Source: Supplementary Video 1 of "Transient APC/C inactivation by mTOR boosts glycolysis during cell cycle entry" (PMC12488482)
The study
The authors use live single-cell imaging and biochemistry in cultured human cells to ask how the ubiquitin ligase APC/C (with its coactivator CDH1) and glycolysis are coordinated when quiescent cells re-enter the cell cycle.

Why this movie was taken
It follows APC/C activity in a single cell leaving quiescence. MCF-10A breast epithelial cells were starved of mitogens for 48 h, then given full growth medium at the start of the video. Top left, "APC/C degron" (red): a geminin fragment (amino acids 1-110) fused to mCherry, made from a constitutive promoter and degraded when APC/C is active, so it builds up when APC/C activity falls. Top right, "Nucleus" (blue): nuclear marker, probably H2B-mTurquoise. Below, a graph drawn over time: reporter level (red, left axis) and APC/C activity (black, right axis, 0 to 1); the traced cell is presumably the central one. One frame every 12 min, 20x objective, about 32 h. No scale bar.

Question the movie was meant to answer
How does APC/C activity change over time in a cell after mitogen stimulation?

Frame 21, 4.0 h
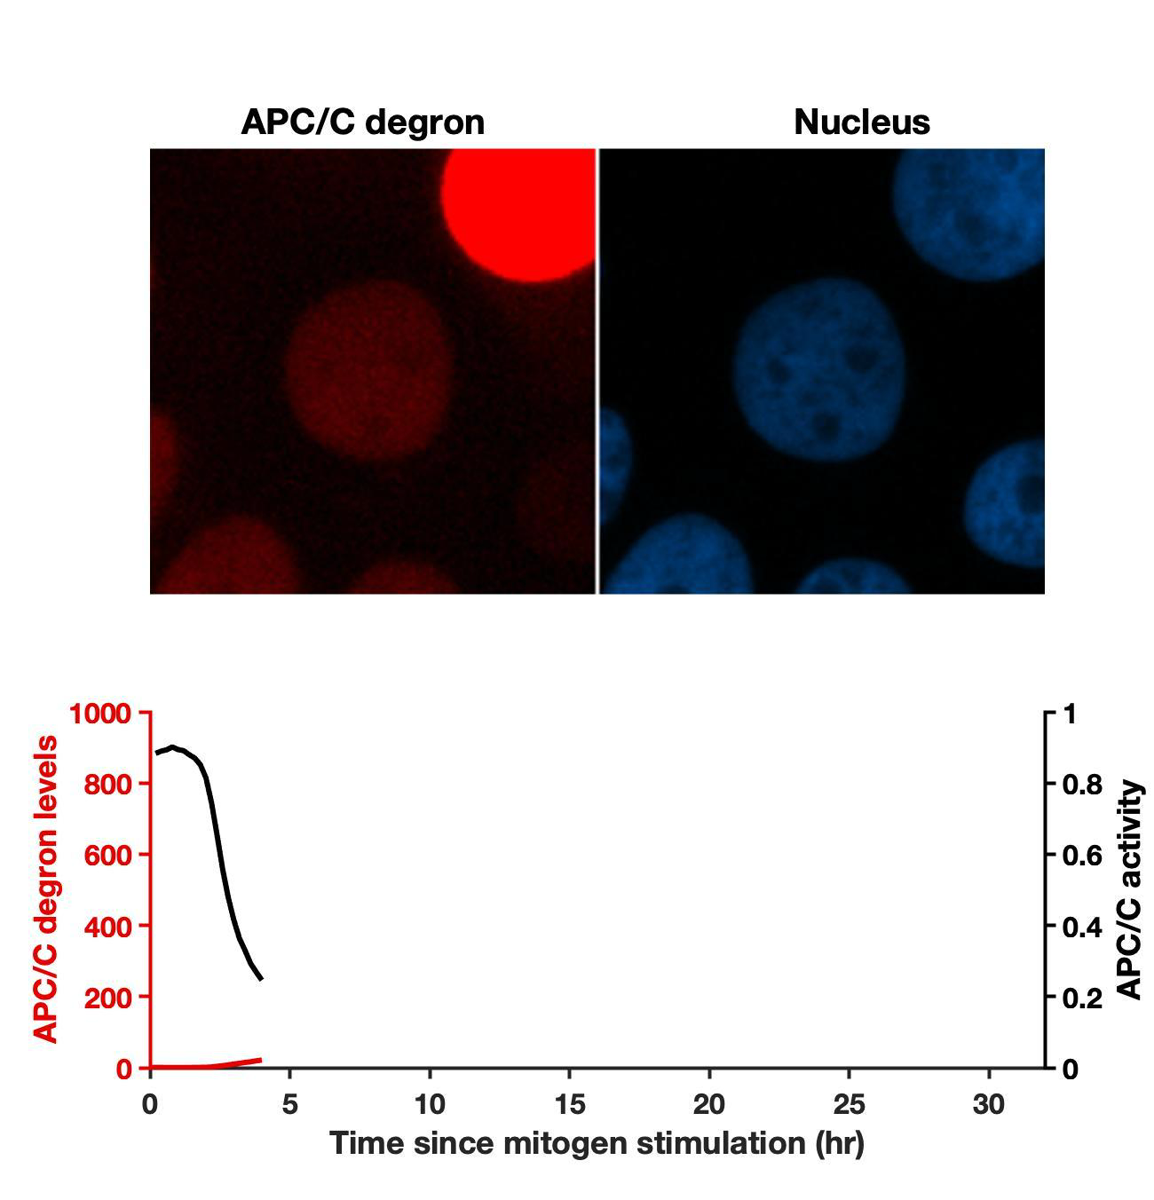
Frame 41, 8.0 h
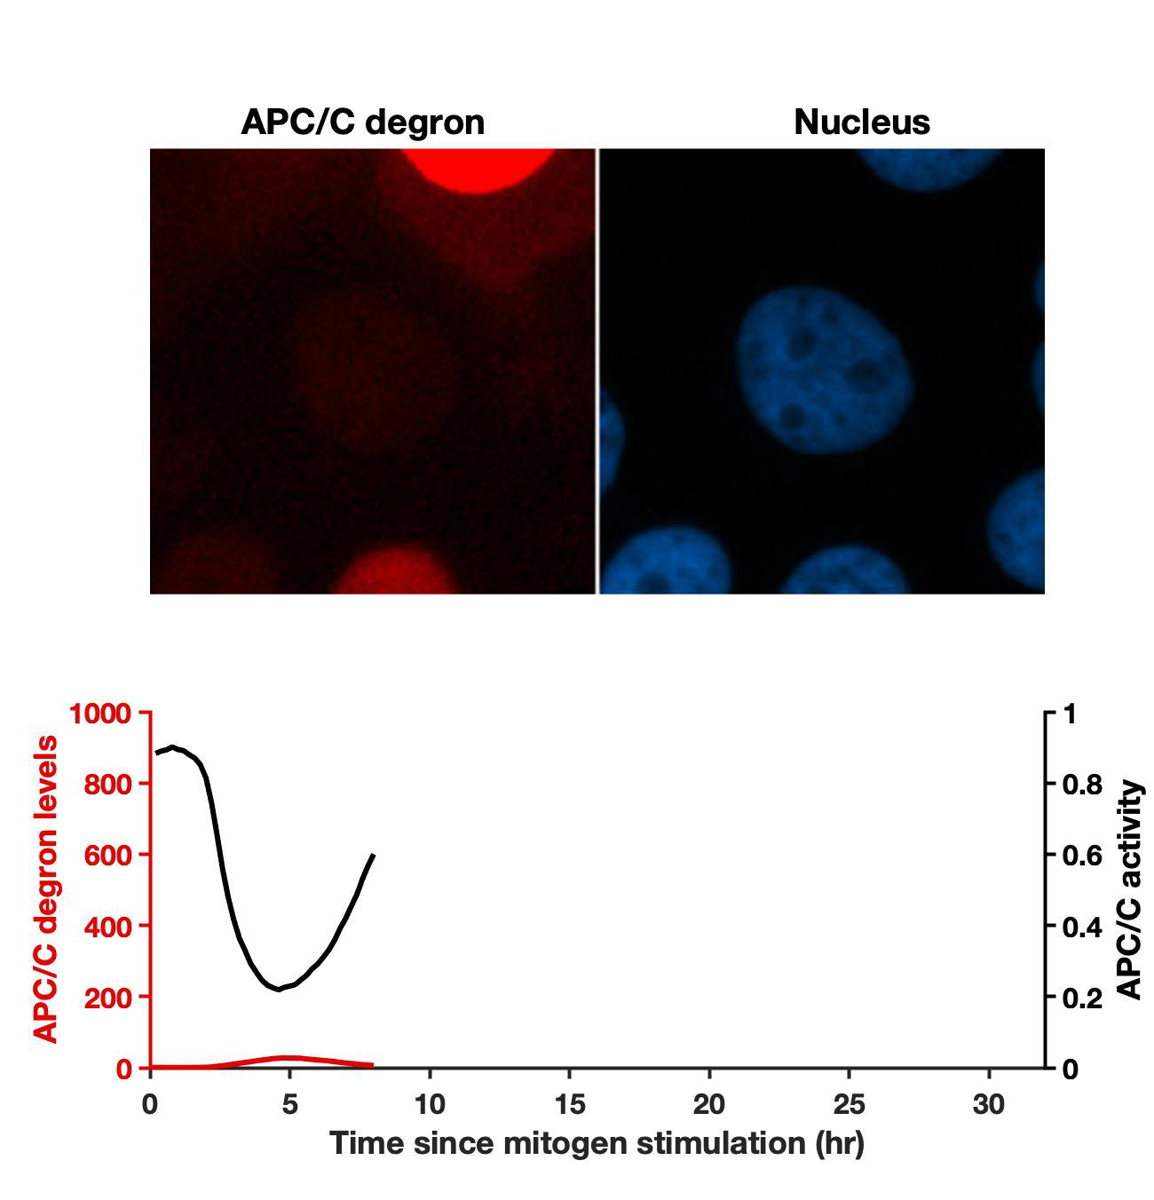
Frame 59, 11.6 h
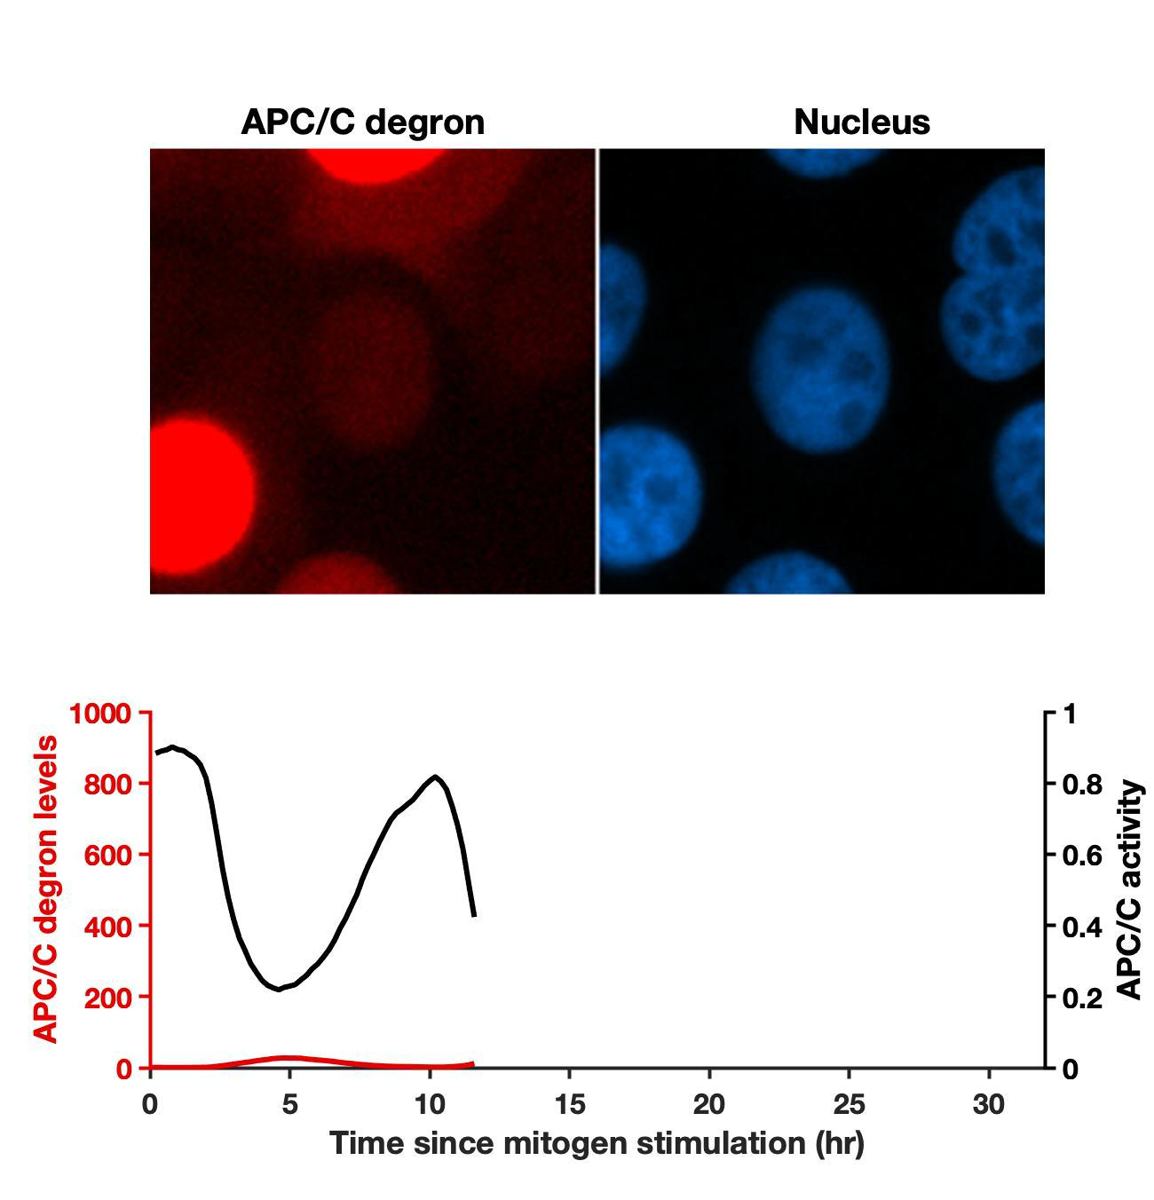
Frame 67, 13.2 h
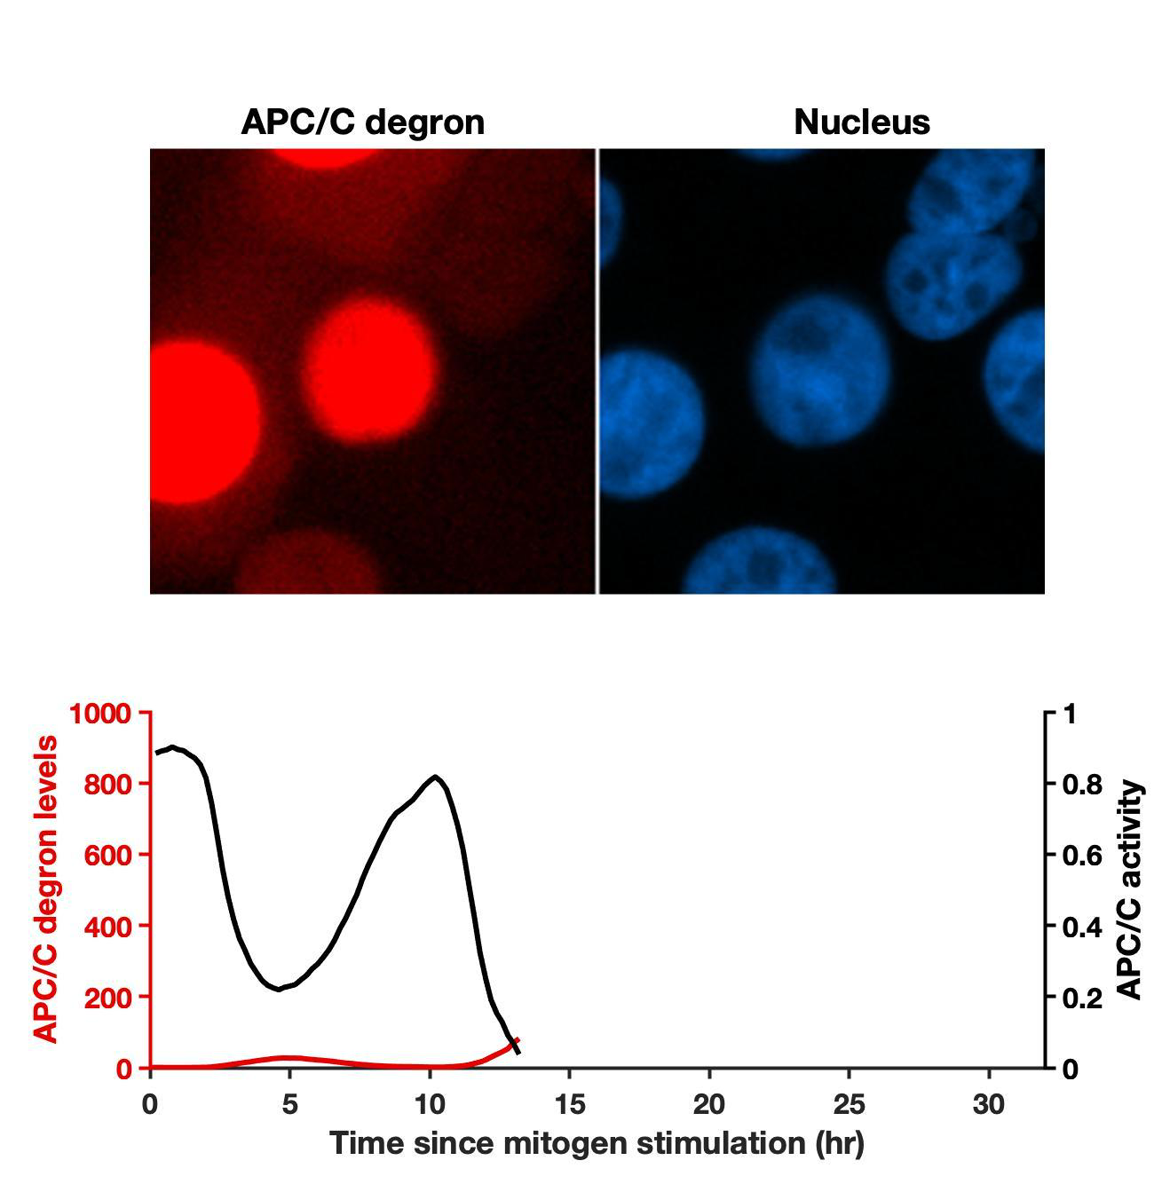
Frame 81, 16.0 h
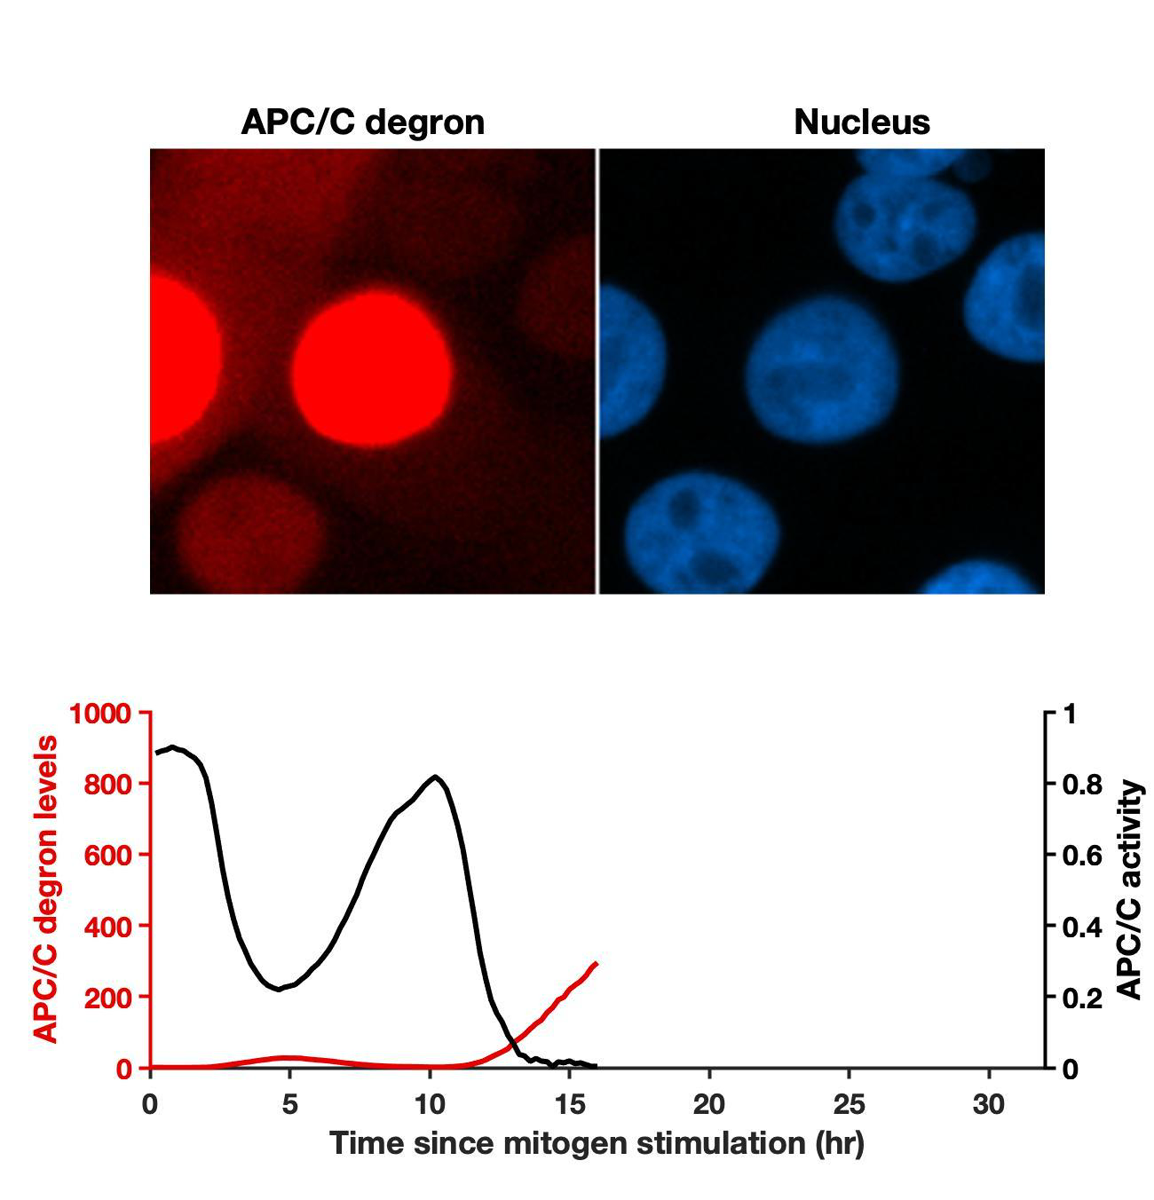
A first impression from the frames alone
One neighbour holds a prolonged intermediate degron level and partly reverses it before switching off fully. Seen: this cell gains degron with the others at 2.6-4.4 h, but keeps rising to about 8 h while the central cell clears. It then holds and dims to a low near 15 h, and rises to display saturation by about 17.3 h. Inference: APC/C appears to stay partly inhibited for many hours without triggering the self-reinforcing switch. That argues for a stable graded state and against inhibition passing quickly through intermediate values. It may be a cell whose restraining signal adapts slowly or whose phosphatase activity is low.

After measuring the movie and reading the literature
One of four cells recovers APC/C late
After resting breast cells were fed, the reporter for a protein-destroying enzyme (APC/C) rose and cleared within a few hours in three of four followed cells, but in one neighbour this first rise lasted over twice as long and partly reversed before the usual full switch-off.

What could not be tested comes first. No readout in this movie gives the neighbour's reporter synthesis, CDK2 activity or CDH1 phosphorylation, and the other movies stop at 12 h. The cause, and how common the behaviour is, are therefore open.

When starved MCF-10A cells are given mitogens, APC/C is briefly and partly inhibited, recovers, and is shut off at the start of S phase. Of four cells in this field followed through the first dip, three cleared the reporter quickly and one, below the central cell, did not.

The observation holds. The neighbour is one nucleus, tracked without a gap in frames 1-90 (seen). Its reporter begins to rise with the others near 2.4 h, peaks at 8.4 h, stays level to about 10 h, falls 2.2-fold by 15 h and saturates by 17.4 h. Its first hump lasts 8.4 h at half height, against 3.4, 2.6 and 2.4 h. The blue marker brightens while red falls, so focus and bleaching are poor explanations. Incomplete reversal is not distinctive: another neighbour also fell only to 25% of its peak, against 24% here.

Does this mean APC/C stayed inhibited? Probably. An activity estimate puts the neighbour at 0.05-0.13 around 8-10 h with the best background, against 0.16 for the central cell's dip by the same method, and at 0.15-0.33 near 14-15 h; other settings lower the recovery to 0.06. The method reads the central dip low (0.16 against 0.23 plotted), and the nucleus is cut by the image edge for ten hours under a rising background. The order of events is firmer than the values.

A stable graded state is not shown, since a slow transient fits equally well. One cell cannot argue against rapid passage when three neighbours pass quickly. Low phosphatase activity is a guess: inhibitor-treated cells also start on time and fail to recover, but that is a resemblance, not a test.

Elsewhere, 0 of 17 mitogen-only hump cells in Videos 2 and 3 held half their peak at 8 and 10 h. About 4 of 12 T129D cells did, only one strongly, so the method can find a plateau.

The paper plots a few late humps (Fig. 1f, Extended Data Fig. 5m), and a referee queried gradual inactivation after other releases. Several figures remained unopened. Reversible inactivation is known under CDK4/6 inhibition (PMC7576148). What is left as new is one well-followed, unusually long dip: an extreme of a known, variable process.

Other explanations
1. Changing reporter synthesis in N with ordinary APC/C timing (about 15%). For: no synthesis readout exists. Against: shared onset; N's steepest unsaturated rise (119 grey/h) is near C (132) and A (145), though saturation makes these lower bounds. A constant higher rate would scale the hump rather than widen it.
2. Crop, focus, dilution or stray light (about 6%). For: N is an edge sliver and local background doubles. Against: H2B rises while red falls, and stray light rises as N falls.
3. Early CDK2/EMI1-type switch-off that then reversed (about 8%). For: estimated activity is very low at 8-10 h. Against: the level plateaus near 130 instead of climbing at the S-phase rate. No CDK2 or EdU readout.
4. Two cells followed as one (about 1%). Against: continuous track.

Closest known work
Nearest opened: PMC12488482 (source): same cells, reporter and dip, with some late humps plotted. Left as new: one cell with a measured 8.4 h first hump followed through partial reversal to its full switch-off; duration differences are not discussed in the passages read.
PMC7576148 (opened, passages): in MCF-10A with CDK4/6 inhibited, APC/C-CDH1 inactivation stays reversible until Rb inactivation. Same: inhibition that can be undone before commitment. Differs: tested with drug plus CDK1/2 inhibition or salt stress; not the early mitogen dip.
Abstracts only: PMC4943722 (yeast Cdh1 biosensor, little timing variability at Start), PMC4802413 (all-or-none G1/S framework), PMC5983510 (model of reversible quiescence-proliferation transition).

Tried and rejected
Identity swap: rejected by continuous tracking. Focus or bleaching: unlikely, H2B rises. Partial reversal as a distinguishing feature of N: dropped, because A reverses to the same fraction (25% against 24%). Comparing N's reconstructed activity with C's plotted minimum (0.22): dropped, because the reconstruction reads C low (0.16). Background offsets 8-18: poor fits (rms 0.18-0.32). A slow decline in Video 3 in the first tracking did not reappear in the second, so it is not counted. The phosphatase-inhibitor panel gave no tracks in either attempt; nothing is concluded from it. Video 2 tracks were not checked by eye (calls ran out).

